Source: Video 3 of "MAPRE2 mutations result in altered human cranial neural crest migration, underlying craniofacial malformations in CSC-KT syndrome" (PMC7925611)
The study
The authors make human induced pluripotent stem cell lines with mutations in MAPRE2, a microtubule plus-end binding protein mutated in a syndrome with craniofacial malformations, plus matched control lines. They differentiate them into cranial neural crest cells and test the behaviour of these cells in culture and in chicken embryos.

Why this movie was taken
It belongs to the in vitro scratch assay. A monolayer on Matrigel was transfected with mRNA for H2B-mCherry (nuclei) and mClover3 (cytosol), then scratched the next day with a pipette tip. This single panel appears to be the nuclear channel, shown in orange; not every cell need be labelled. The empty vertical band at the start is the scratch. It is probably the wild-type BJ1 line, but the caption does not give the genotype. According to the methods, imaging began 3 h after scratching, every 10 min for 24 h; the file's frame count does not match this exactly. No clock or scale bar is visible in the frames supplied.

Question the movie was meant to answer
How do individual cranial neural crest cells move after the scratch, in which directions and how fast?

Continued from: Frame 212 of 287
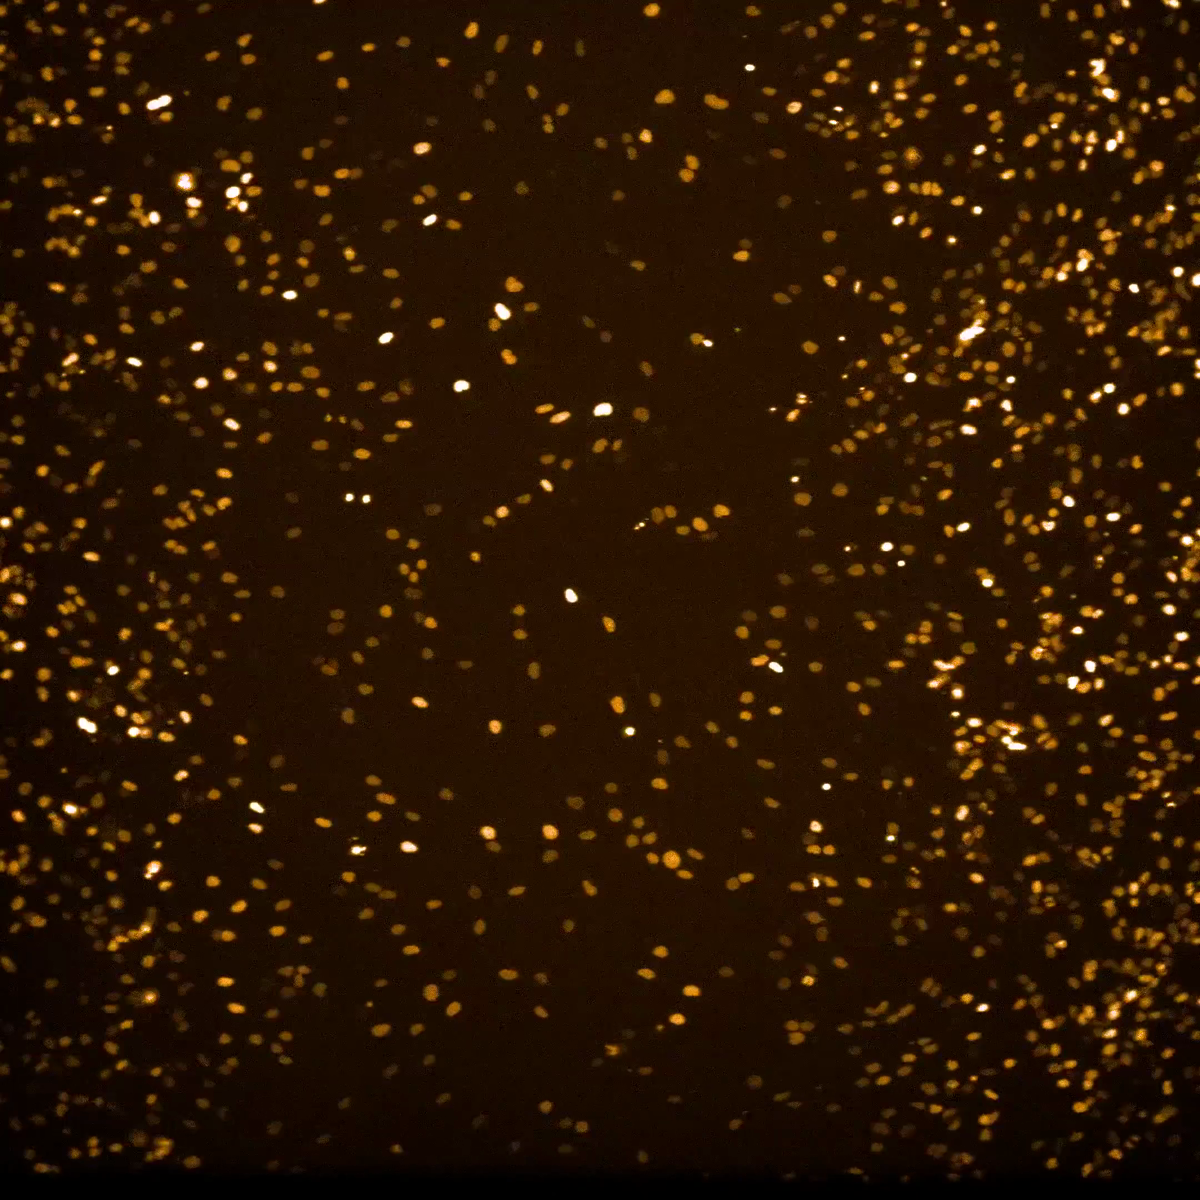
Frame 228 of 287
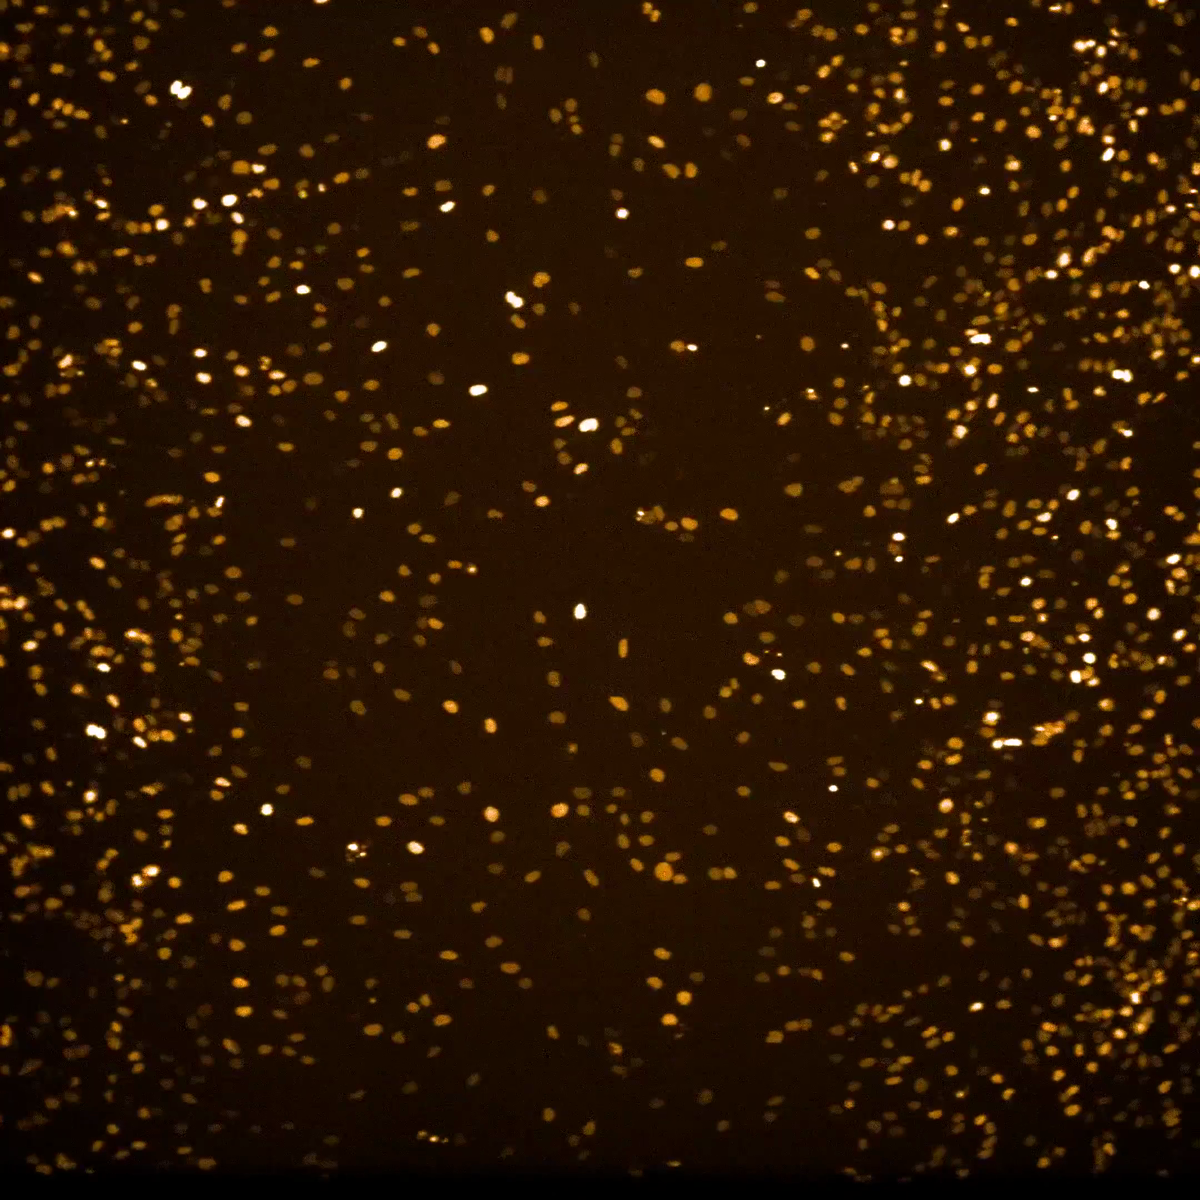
The cells keep trickling inward, but the labelled ones travel little because unseen neighbours now occupy most of the gap. Brightfield of this field leaves only about a fifth of the central strip bare. On the sparser side, the newborn sisters move from about one nuclear length apart to about three: one heads gapward while the other shifts mainly along the edge. Their separation extends well beyond the first split, so crawling probably now adds to what the spindle began; repulsion could contribute, but is not required.

A bright mid-gap cell does the opposite, backing toward two neighbours until about one length separates it from the nearer. The cytosol movie shows these bodies already packed against each other, so contact does not cause prompt dispersal. Other bright mid-gap cells shift by only about a length with undivided nuclei, extending the stalls seen earlier.

The scattered chromatin near the denser margin and in mid-gap still forms no nuclei, as expected after apoptosis. Low on the sparser side, a new cluster of small bright bodies coincides with dark, blebbed bodies lying over the layer in brightfield, so it is probably dead or loose material rather than a mitosis.

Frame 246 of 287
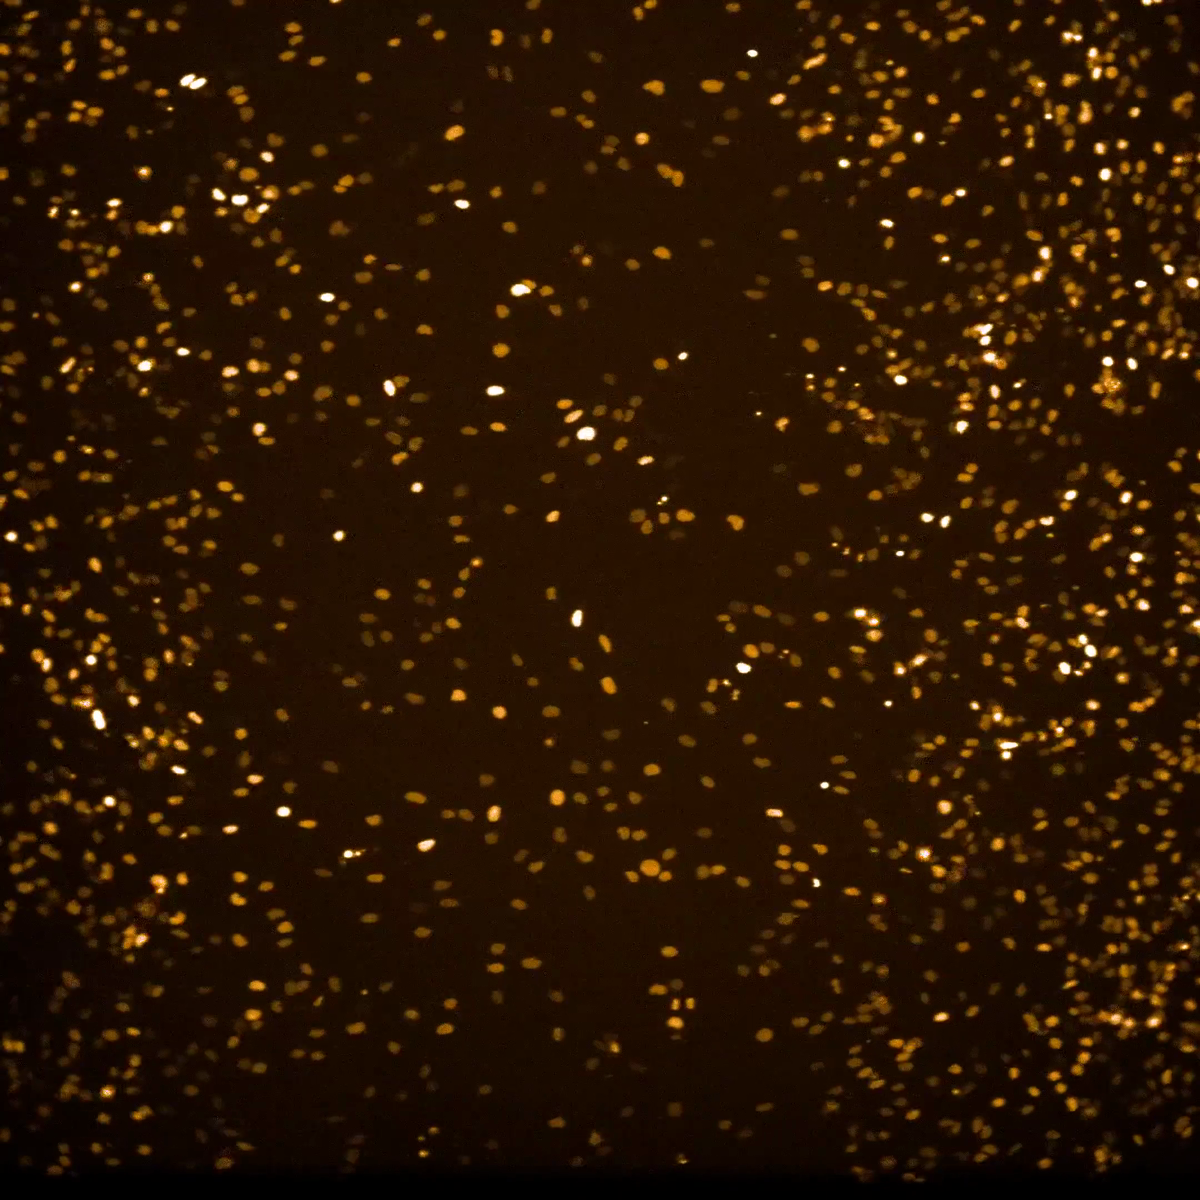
The newborn sister cells on the sparser side now part decisively. Their spacing roughly doubles as one gains over a length gapward while the other backs about two lengths toward the layer and along the edge. Independent crawling is now a better explanation than spindle separation, though repulsion could have set their headings.

Two bright cells within the dense flank opposite do the reverse. One retreats about two or three lengths from the gap until they are only a length apart; the cytosol movie of this field shows them pressed together, and neither recoils. Lower on that side, another bright cell steadily gains about two to three lengths gapward, showing that persistent migration remains possible this late.

Low in mid-gap, a nucleus compacts, brightens and resolves into two parallel bars inside a rounded cell, a clear anaphase. The brightest mid-gap nuclei hardly shift. Brightfield shows the gap almost closed, with little bare matrix around any of them, so these cells are now part of a near-continuous layer rather than stalled in the open. A granular cluster suddenly appears in the denser layer; drifting debris is as plausible as a death there.

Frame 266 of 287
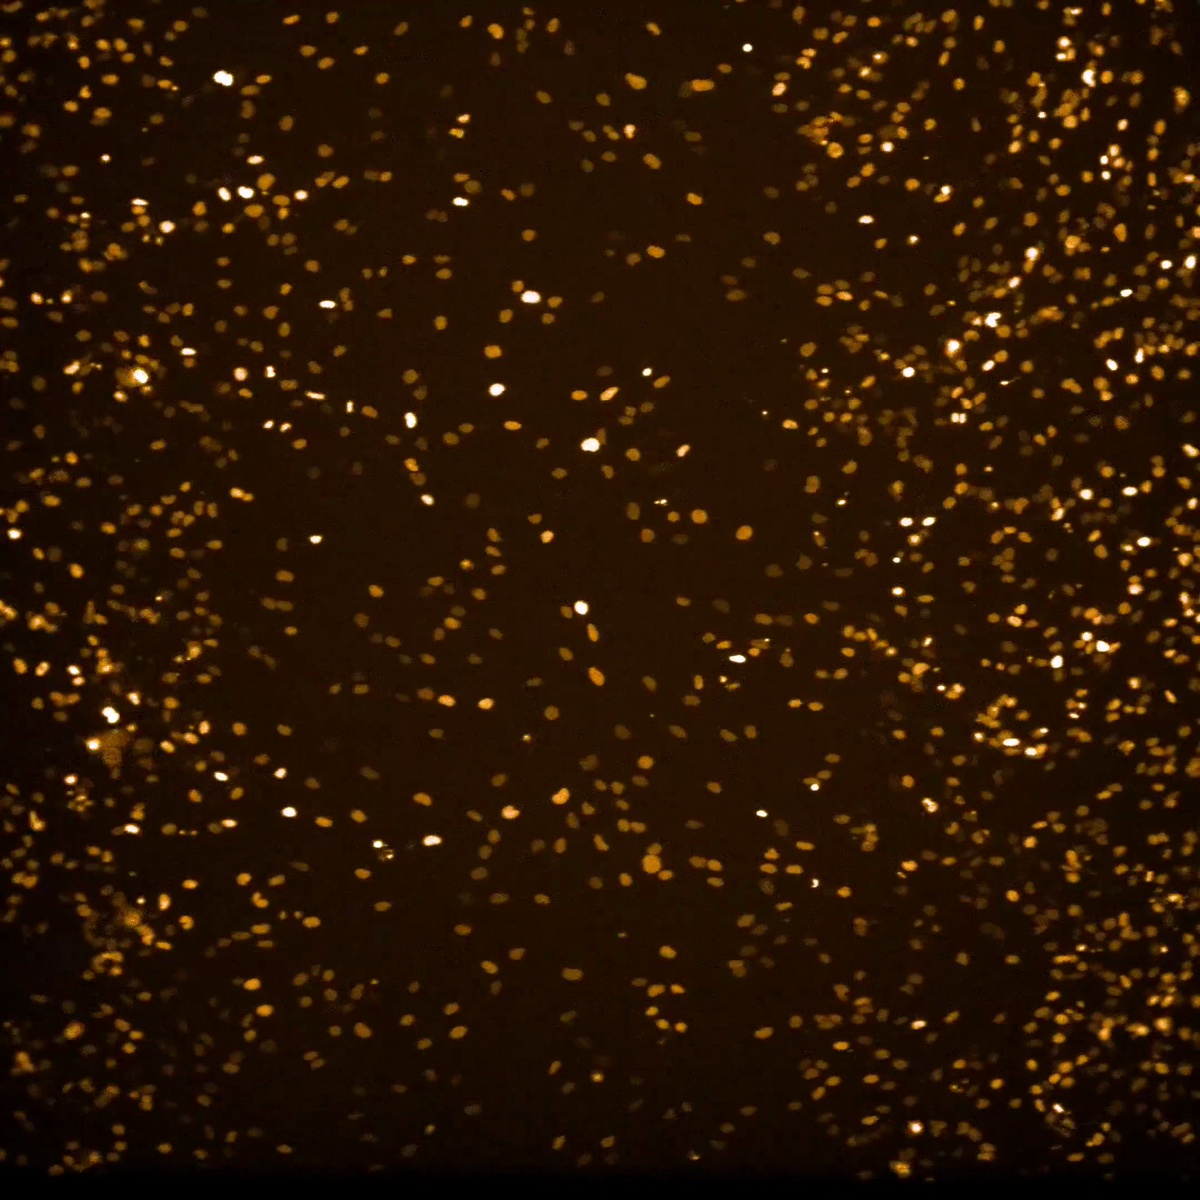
The cells still shift gapward unevenly inside what brightfield shows to be a nearly closed layer, and closeness still need not scatter them. In the denser flank, the two bright cells that drew together now gain over a length side by side, their cytosols still joined in the companion movie. High in the sparser flank, another bright pair advances about two lengths and ends with nuclei nearly touching. Shared bias or adhesion between neighbours could explain this. In contrast, the sparser-side sisters keep parting, one backing toward the layer, so their opposite headings persist. One bright cell nearby gains two or three lengths obliquely, while most bright mid-gap cells again shift by a length or less.

Low on the sparser side, a cluster of small bodies travels steadily about two lengths gapward as a unit. This cluster is the remnant of the cell that died beside the front near frame 70: it lies as dark, blebbed bodies over the layer and its cytosol has broken into round beads. A dead cell cannot crawl, so living neighbours are probably carrying it, on their surface or engulfed. The granular cluster in the denser layer has gone, favouring drifting debris.

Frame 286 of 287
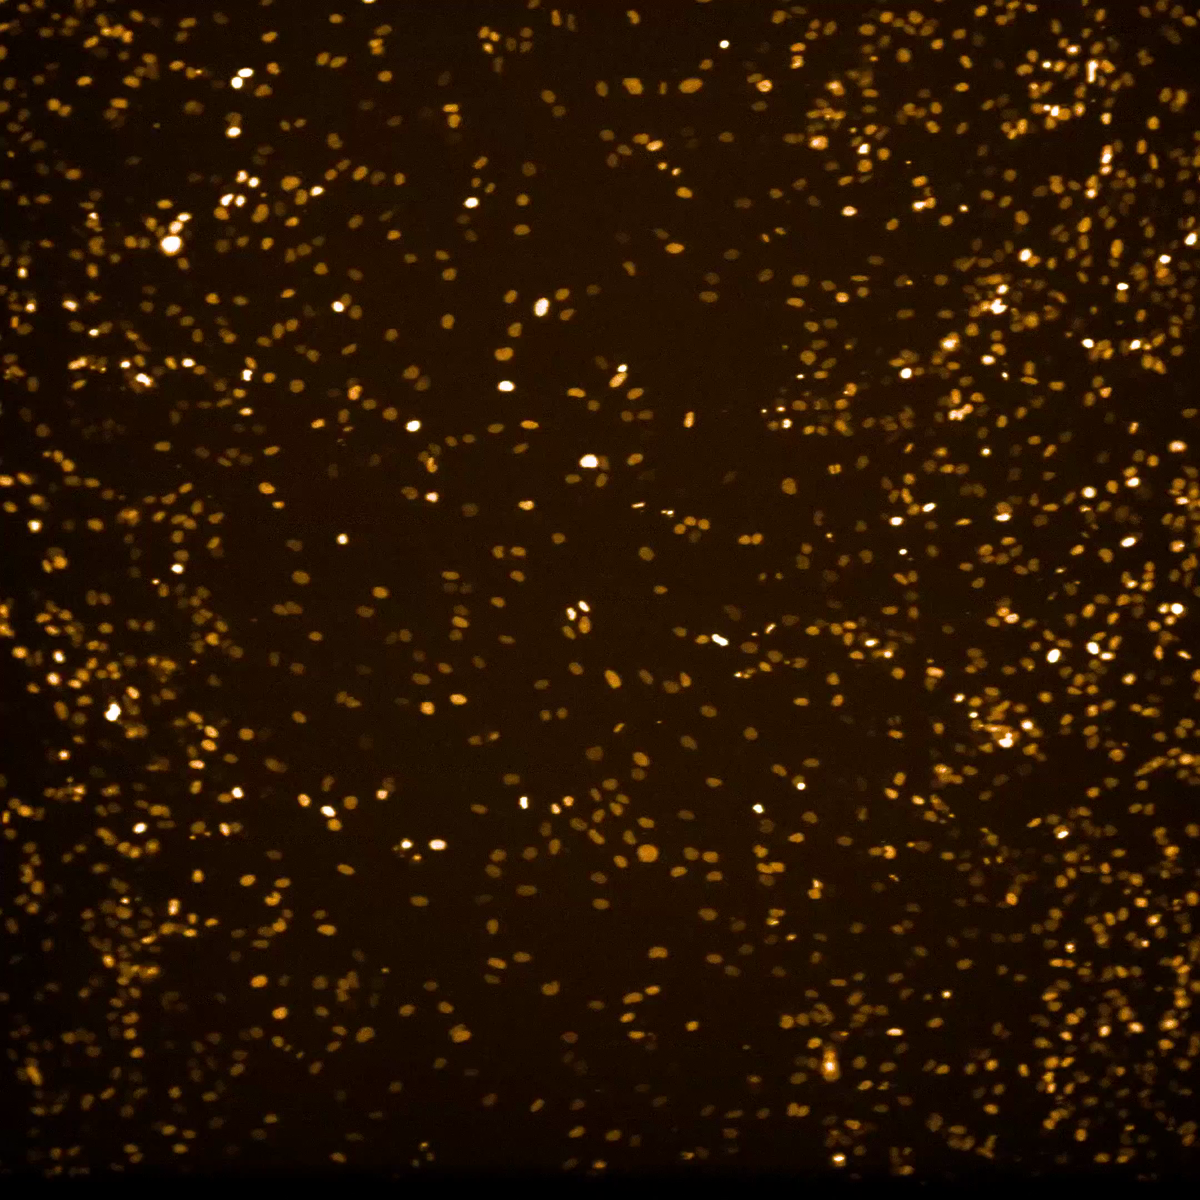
The cells inside the former gap are still dividing at the end of the recording, adding occupants without much travel. On the denser side, two neighbouring large nuclei compact and split in quick succession, each leaving two smaller nuclei, as expected of anaphase and decondensation. The size beforehand fits replicated DNA. Their timing may be chance or recent shared ancestry. The bright mid-gap nucleus that had led the denser margin earlier also gives way to a close pair: its cell rounds up at about frame 274 and splits by 278. Rounding occupies only those last 20 minutes or so, so mitosis does not account for the hours it spent nearly still.

Migration has not stopped: two bright sparser-side cells gain about two to three lengths gapward. The remnant of the dead cell is carried about two lengths farther, no slower than many living neighbours, so the layer beneath it is still moving.

The labelled populations intermingle and labelled nuclei stay sparser here than in the flanks, but brightfield of the same field shows the strip about 95% covered. The scratch has therefore closed, and the apparent gaps in this panel belong mostly to unlabelled cells.

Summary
Human cranial neural crest cells left both margins of a scratch and closed it over a day. A loose vanguard of separately moving cells went first, with a denser layer following. H2B-mCherry shows only the labelled nuclei; the paper's brightfield and cytosol movies cover the same field at the same times and show many unlabelled cells. Leaders were moving gapward by frame 12. By frame 62 the foremost labelled nuclei had advanced about twelve nuclear lengths from the sparser margin and nine from the denser one, halving the distance between them. Between frames 62 and 76 followers overtook leaders, and by frames 104 to 136 the populations were interleaving, with stalls and reversals. Cells divided at the margins from the start and inside the gap from about frame 60; fragmented nuclei of dying cells appeared from about frame 70. Detected labelled nuclei rose about 70% overall, so division, plus any inflow from outside the field, helped refill the flanks and the gap. In brightfield the central strip was about 80% bare at frame 97, 50% at frame 161 and 5% at the end, so the sparse look of the last frames reflects partial labelling. Each image is stored twice: 144 images at 10 min give 24 h, or about 5 min per frame.

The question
The movie answers much of it. Cells move preferentially into the gap (frames 1 to 62), but many slide along the margin, turn or back up, and mid-gap headings become mixed (frames 120 to 286). The foremost cells gained about 1.7 to 2.3 nuclear lengths per hour through frame 62, and the fastest reached about six (frames 76 to 90). The median net speed of labelled cells in the gap fell from about 1.4 lengths per hour at first to about 0.6 late on. No scale bar is given; assuming nuclei 12 to 16 µm long, these are very roughly 20 to 37, 70 to 100, 17 to 22 and 7 to 10 µm/h. The cytosol movie shows that several turns and separations follow real contact lasting about half an hour to over an hour, which fits slow contact inhibition, but other touching cells stay together or slip past each other, and unlabelled cells often take part. Genotype effects cannot be judged from this panel.

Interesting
First, late stalls go with crowding by cells this panel does not show. From frame 104 on, labelled cells with mostly bare surroundings moved about 1.8 lengths per hour, against 0.7 where brightfield showed full cover. Brightness explained little: brighter nuclei were only slightly slower (rank correlation about -0.13 after frame 196). Confidence in the association is high and in crowding as the cause moderate, since cells at the open edge may also differ in state and both change with time. Re-scratching a closed region would test whether stalled cells resume.

Second, cells divide within the gap, so occupancy overstates migration. Rounding is visible for only about 10 to 20 minutes, so mitosis explains brief stops but not stalls of hours. At least one daughter born in the gap died about four hours later. Confidence in division is high, but its share of closure is unknown. Lineage tracking, EdU labelling and a brief mitotic block compared with untreated cells would measure it.

Third, a cell that died near frame 70 left a cluster of chromatin bodies that later moved about four lengths gapward (frames 246 to 286). Its blebbed, beaded remains cannot crawl, so living cells probably carried it on top or engulfed. Confidence in death is high and in the mode of carriage low. A membrane marker, an acid-sensitive dye and optical sections would distinguish the two.

